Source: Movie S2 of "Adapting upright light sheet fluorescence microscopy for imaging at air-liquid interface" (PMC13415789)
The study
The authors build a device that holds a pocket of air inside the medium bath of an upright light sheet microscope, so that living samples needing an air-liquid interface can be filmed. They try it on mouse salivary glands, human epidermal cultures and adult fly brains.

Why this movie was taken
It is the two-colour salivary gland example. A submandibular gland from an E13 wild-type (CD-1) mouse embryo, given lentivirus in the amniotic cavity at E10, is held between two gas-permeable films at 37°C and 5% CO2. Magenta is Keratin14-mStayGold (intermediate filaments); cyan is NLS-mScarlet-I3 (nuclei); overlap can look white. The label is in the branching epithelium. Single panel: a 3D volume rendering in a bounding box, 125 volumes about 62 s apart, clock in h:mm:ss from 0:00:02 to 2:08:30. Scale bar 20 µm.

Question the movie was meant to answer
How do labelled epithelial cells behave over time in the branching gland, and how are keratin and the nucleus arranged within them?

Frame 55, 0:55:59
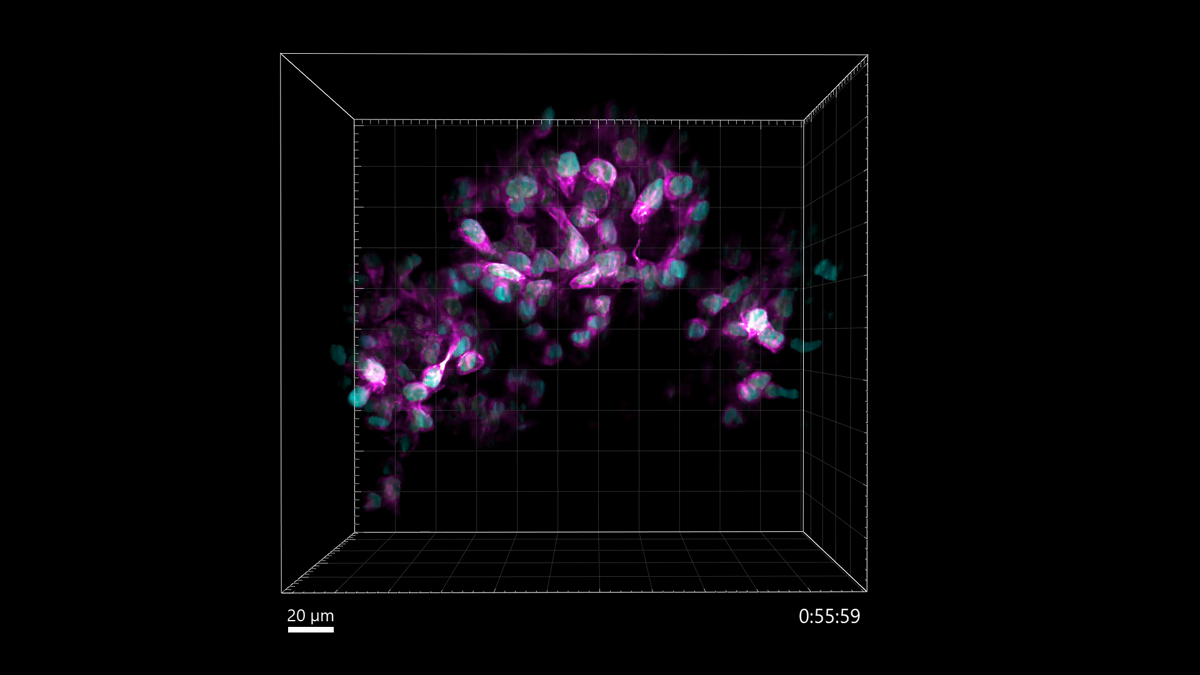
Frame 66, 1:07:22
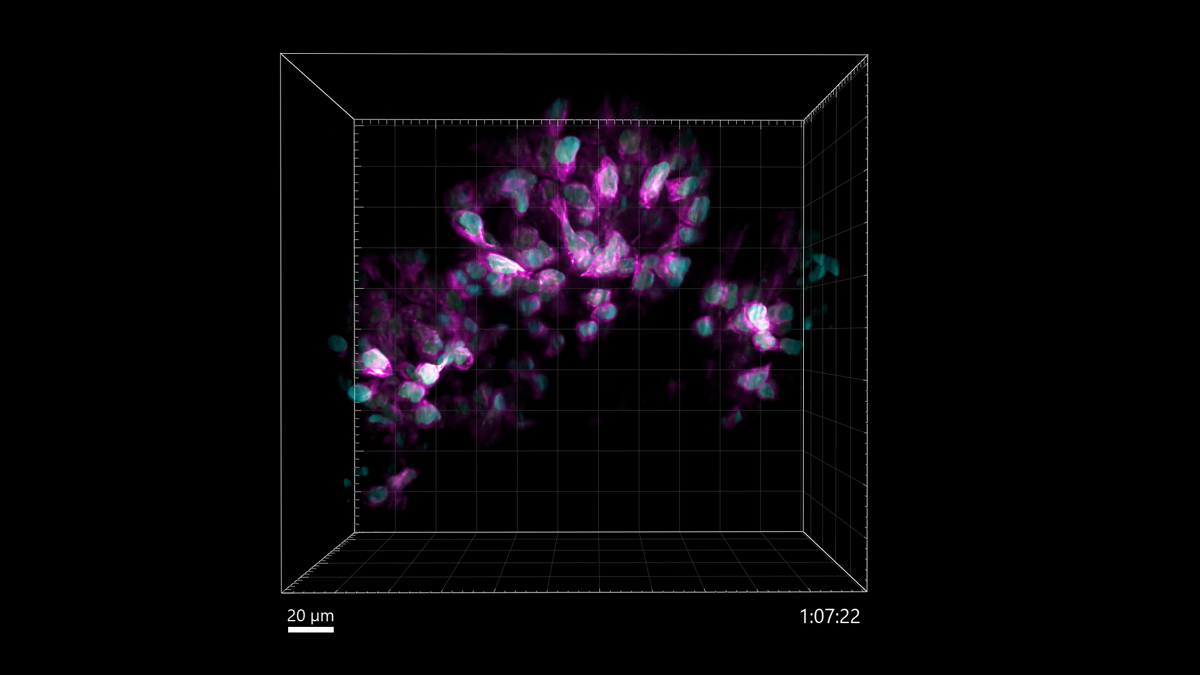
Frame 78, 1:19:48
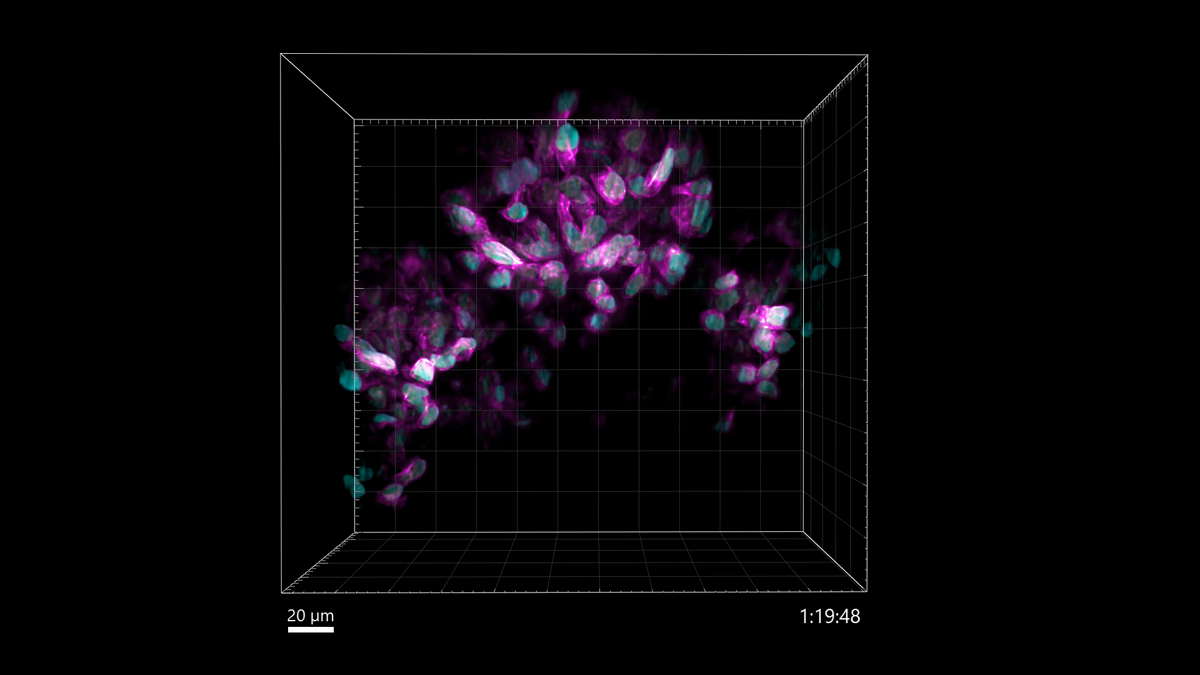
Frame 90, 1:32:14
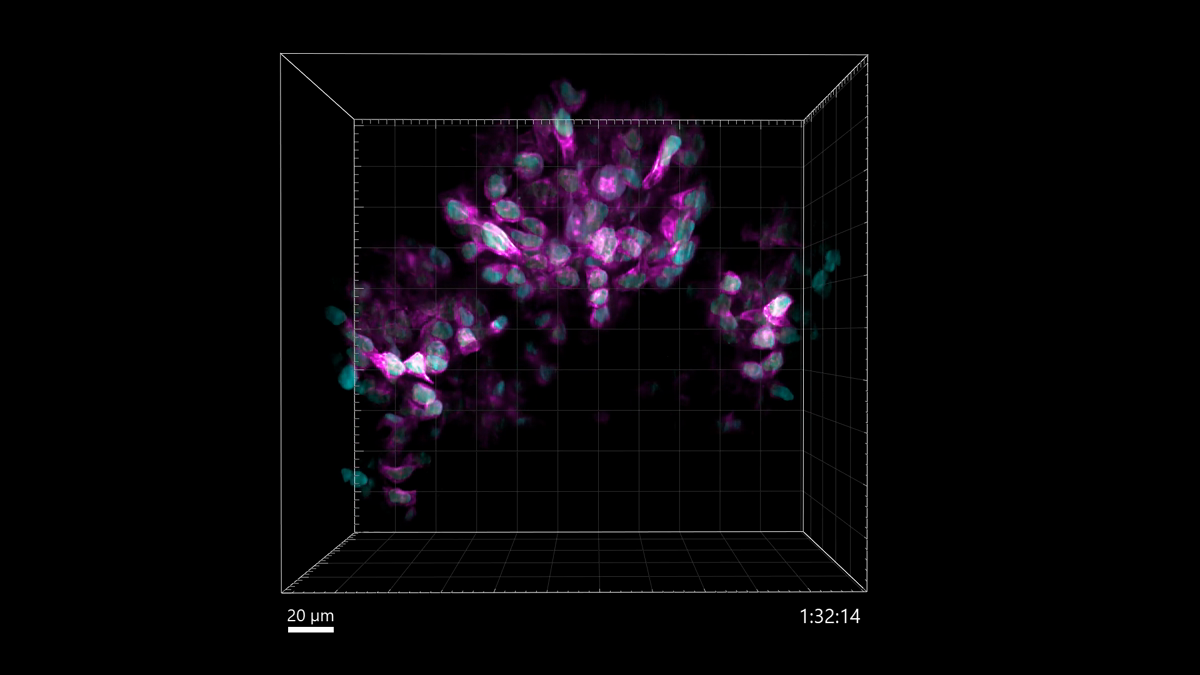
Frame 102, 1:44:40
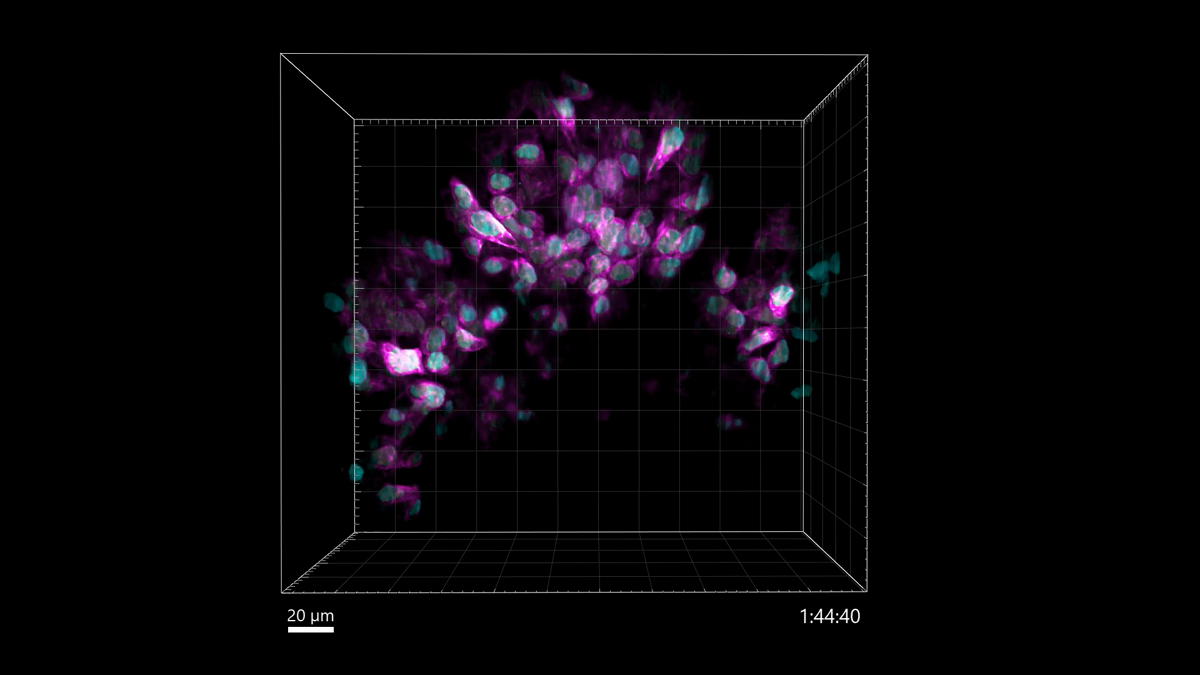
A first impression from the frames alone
Mitotic keratin 14 is condensed early, dissolves only just before cleavage, then returns. Frames: after the nuclear reporter disperses, the keratin cage gives way to spots and then a compact mass. The mass fades to a diffuse pool only minutes before the cell becomes two-lobed (first cell: mass until about 1:14, diffuse by 1:17, lobes at 1:18-1:20; second: mass until about 1:40, lobes at 1:49-1:51). Established: keratins are phosphorylated and partly solubilised in mitosis, and other intermediate filaments either cage the spindle or disassemble. Inference: a simple rule of 'disassemble on entry, reassemble on exit' would not put the most diffuse state this late. Dissolution may be tied to anaphase or cleavage, perhaps through cleavage-associated kinases such as Aurora B or Rho-kinase, so that a stiff filament mass does not block the furrow. Two cells support the order well.

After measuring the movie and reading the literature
Keratin body in dividing cells disperses late
In three dividing cells of one mouse salivary gland bud, tagged keratin 14 gathers into a compact body at the cell centre for roughly a quarter of an hour and then disperses near the time the cell splits; the two cells with a usable measurement were diffuse for only about three minutes before keratin began to re-form.

The tests that would prove the cause are absent: no DNA or spindle label, no arrested cells, no inhibitor, no endogenous keratin. What the movie can show is an order of events, and it does so in three dividing cells of one gland.

As the nuclear reporter disperses, the keratin cage around the nucleus gives way to two bright spots that merge into a body in the cell centre (3 of 3 cells by eye). The body lasts roughly 15 minutes. It looks hollow in cells A and C and briefly in B, but automatic measures do not establish this: the hole search in C found nothing, and B's centre is clearly dim in one frame only.

The body then fades and keratin returns (3 of 3 by eye, 2 of 3 with a usable measurement). In B, contrast falls from about 2.1 to 1.3 between frames 97 and 100 and recovers by 103-105, while summed signal changes about 11%: redistribution, not bleaching. In A, two residual peaks separate along the division axis, from about 9 to 12 um, and the profile is flat at frame 77 as the nuclear reporter begins to gather at both ends. This polar split is seen in A only. In C the contrast measure does not show the change, and in A the total signal falls by about 17%.

So the first reader's observation is confirmed, with a third cell. A rule in which this tagged keratin is fully disassembled on entry does not fit any of the three. The link to cleavage is weaker. The diffuse state precedes visible lobes by 0-1 frame in A but about 8 frames in B, and keratin re-forms before lobing in B but after it in A. Anaphase or mitotic exit is the better guess, yet B's nuclear reporter gathers only after its diffuse state, and the similar intervals (about 17-22 frames) leave a fixed timer open. Aurora B and Rho-kinase are untested.

The construct is the main caution: K14-mStayGold from an EF1a lentiviral promoter may clump in mitosis without matched keratin 5. Reversibility, and like behaviour in a dim and a bright cell, argue against a dead aggregate but do not show what native keratin does.

The paper's text, Fig. 2 and supplement do not report it. The nearest opened work, keratin 8-YFP embryos, describes diffuse keratin rising at entry with persistent border dots. Mitotic keratin spots and spindle cages are, from memory, known in culture. I score this as a new in-tissue case of a known kind.

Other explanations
1. Fixed time after envelope breakdown (about 25%). For: about 17-22 frames in 3 of 3 cells. Against: only A's coupling to separating ends (1 of 3). Needs arrested cells.

2. Overexpression aggregate (about 35% that it contributes materially). For: EF1a lentiviral K14-mStayGold without matched K5; spots bright enough to bleed into cyan. Against: reversible in 3 of 3 by eye; a dim cell (A) and a bright cell (B) behave alike; interphase cells show networks and cages. Endogenous keratin untested.

3. Dispersal specifically to clear the furrow (about 15%). Gap from diffuse state to lobes varies: about 0-1 frame in A, about 8 frames in B, unclear in C. In B keratin is re-condensing near the middle before lobes; in A it returns after lobes (1 of 2 each way).

4. Mechanical opening by spindle elongation (about 15%). For: separating caps in A. Against: not seen in B, which becomes uniformly diffuse.

5. Focus, bleaching or display artefact (<3% for B, about 10% for C). B's contrast falls and returns with an 11% change in sum.

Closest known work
PMC4355630 (opened, passages on division) is the nearest paper opened: keratin 8-YFP knock-in mouse embryos. Same: live keratin in dividing embryonic epithelium, a transient diffuse pool, rapid network return in late blastocysts. Differs: diffuse signal rises on mitotic entry and clears at the end; border dots persist; no central body or late dispersal in the passages read. What is left as new: the K14 order (central body first, most diffuse state late) in a living gland, 3 cells.

PMC6744490 (abstract only, a check, not opened): vimentin goes to the cortex in mitosis; a tailless mutant tangles with chromosomes. PMC12750452 (abstract only, a check, not opened): Aurora B stabilises vimentin in mitotic cells.

From memory, not found by search, not opened: Lane 1982 (mitotic keratin spots), Aubin 1980 and Mandeville & Rieder 1990 (keratin persisting or caging the spindle), Windoffer & Leube keratin-GFP, Inaba 2018 (K5/K14 phosphorylated by CDK1, Aurora B and Rho-kinase). If recalled rightly, they cover most elements separately.

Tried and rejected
Other divisions sought in early frames and in the left and right buds (sampled frames only): none clear enough to score, so a dividing cell without the body could have been missed. K14 division in S3: none in the frames viewed. Metaphase duration from S1 H2B: one mitotic figure at about 39-49 min, not timed. Automatic hole detection failed in C. ROI contrast works in B but is contaminated in A and C. A claim that keratin always returns before lobing was dropped: true in B, false in A. A general claim of conserved signal was narrowed to B.

